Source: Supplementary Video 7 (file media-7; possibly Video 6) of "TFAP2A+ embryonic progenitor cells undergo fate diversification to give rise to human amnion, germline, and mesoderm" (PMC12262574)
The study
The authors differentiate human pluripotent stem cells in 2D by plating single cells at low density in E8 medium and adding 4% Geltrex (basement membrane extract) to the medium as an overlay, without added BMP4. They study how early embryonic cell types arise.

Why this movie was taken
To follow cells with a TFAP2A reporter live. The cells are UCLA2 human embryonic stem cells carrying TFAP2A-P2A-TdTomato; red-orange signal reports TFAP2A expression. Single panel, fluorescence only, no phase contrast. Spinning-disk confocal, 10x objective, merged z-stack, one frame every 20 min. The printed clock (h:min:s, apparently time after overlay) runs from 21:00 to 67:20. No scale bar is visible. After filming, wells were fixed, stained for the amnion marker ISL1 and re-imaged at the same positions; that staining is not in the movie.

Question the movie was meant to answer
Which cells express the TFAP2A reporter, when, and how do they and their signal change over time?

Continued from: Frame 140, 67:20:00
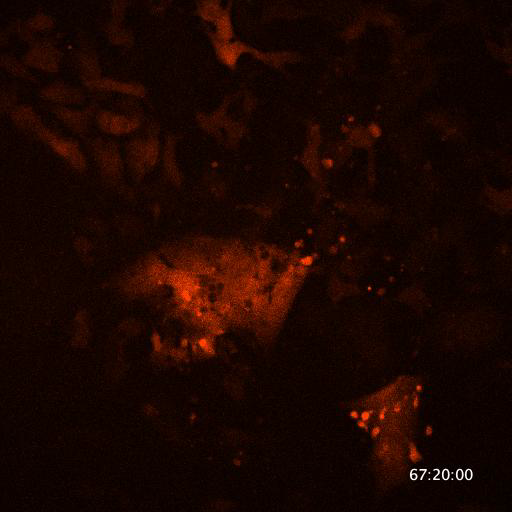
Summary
Human pluripotent stem cells under a basement membrane overlay, without added BMP4, activate TFAP2A unevenly. At 21 h a few cells are bright along a faint, nearly continuous track. By 27 h this is a complete branched cord, which looks tensioned as its cells pull, migrate and change neighbours. By 41:20 the upper arms also express the reporter, weakly, around a few much brighter cells. Expression does not stop proliferation: strongly positive cells probably divide from 24:40, the isolated bright cell divides clearly at 31:40, and the brightest cell at about 47:00. From about 53:40 the cord loses its outline as many weak cells occupy the surroundings, while strong cells contract, respread and develop dark holes, probably vacuoles (59:40). Two strong cells fragment at 61:40, probably by apoptosis, although equally bright cells survive. By 67:20 the surviving strong junction cells form a continuous sheet, and weak cells on the upper left are narrow and aligned. TdTomato must mature and persists, so these times lag the gene's activity.

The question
The movie answers this partly. It shows that TFAP2A is expressed by a few cells by 21:00, more by 41:20, and many, mostly weakly, by 53:40 and 59:40. Levels then diverge. The isolated cell and its probable descendants increase their total signal about ninefold between 21:00 and 63:40, whereas the typical signal of positive cells on the upper left peaks near 43–45 h and halves by 67:20. Lamp decline or bleaching alone cannot explain opposite trends; dilution by division, reduced expression, depth or newly arrived faint cells could. Migration into view probably also adds positive cells. Strong and weak cells coexist throughout, and positive cells migrate, divide, flatten and sometimes die. The late dimming of the strongest cells, after 63:40, is too fast for gene shutdown alone. The movie cannot give the induced fraction, because negative cells are invisible here, though the transmitted-light companion movie shows many in and around the cord; nor the true onset, complete lineages, or amnion identity, which needs ISL1.

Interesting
1. Strong junction cells end unusually broad and flat, with probable vacuoles (59:40, 67:20), while weak ones stay small. High TFAP2A might accompany squamous, amnion-like maturation: in BMP-treated cysts TFAP2A precedes ISL1 and is needed for amnion to mature [PMC11272160], although another model found no detectable amnion defect without it [PMC10203729]. These cells may instead be stressed or less crowded. Confidence is moderate for the shape and low for the cause. Membrane and nuclear labels, ISL1 staining and graded TFAP2A expression would test it.

2. Bright round bodies stay on the isolated cells and travel with weak cells after the deaths (63:20–67:20). Neighbours may engulf apoptotic fragments, though the isolated cells' bodies may be their own, since the first appear where a process had been. Confidence is low to moderate. Confocal sections with a caspase sensor, a lysosomal dye and a pH-sensitive label would distinguish uptake from attachment.

3. Neighbouring cells keep different reporter levels for hours, and daughters start similarly bright (31:40, 47:00). The isolated group keeps brightening beside neighbours with almost no reporter. Expression level may be heritable, but stable TdTomato passed on at division could explain part of this. Confidence is low. A destabilised reporter with nuclear lineage tracking would separate the two.

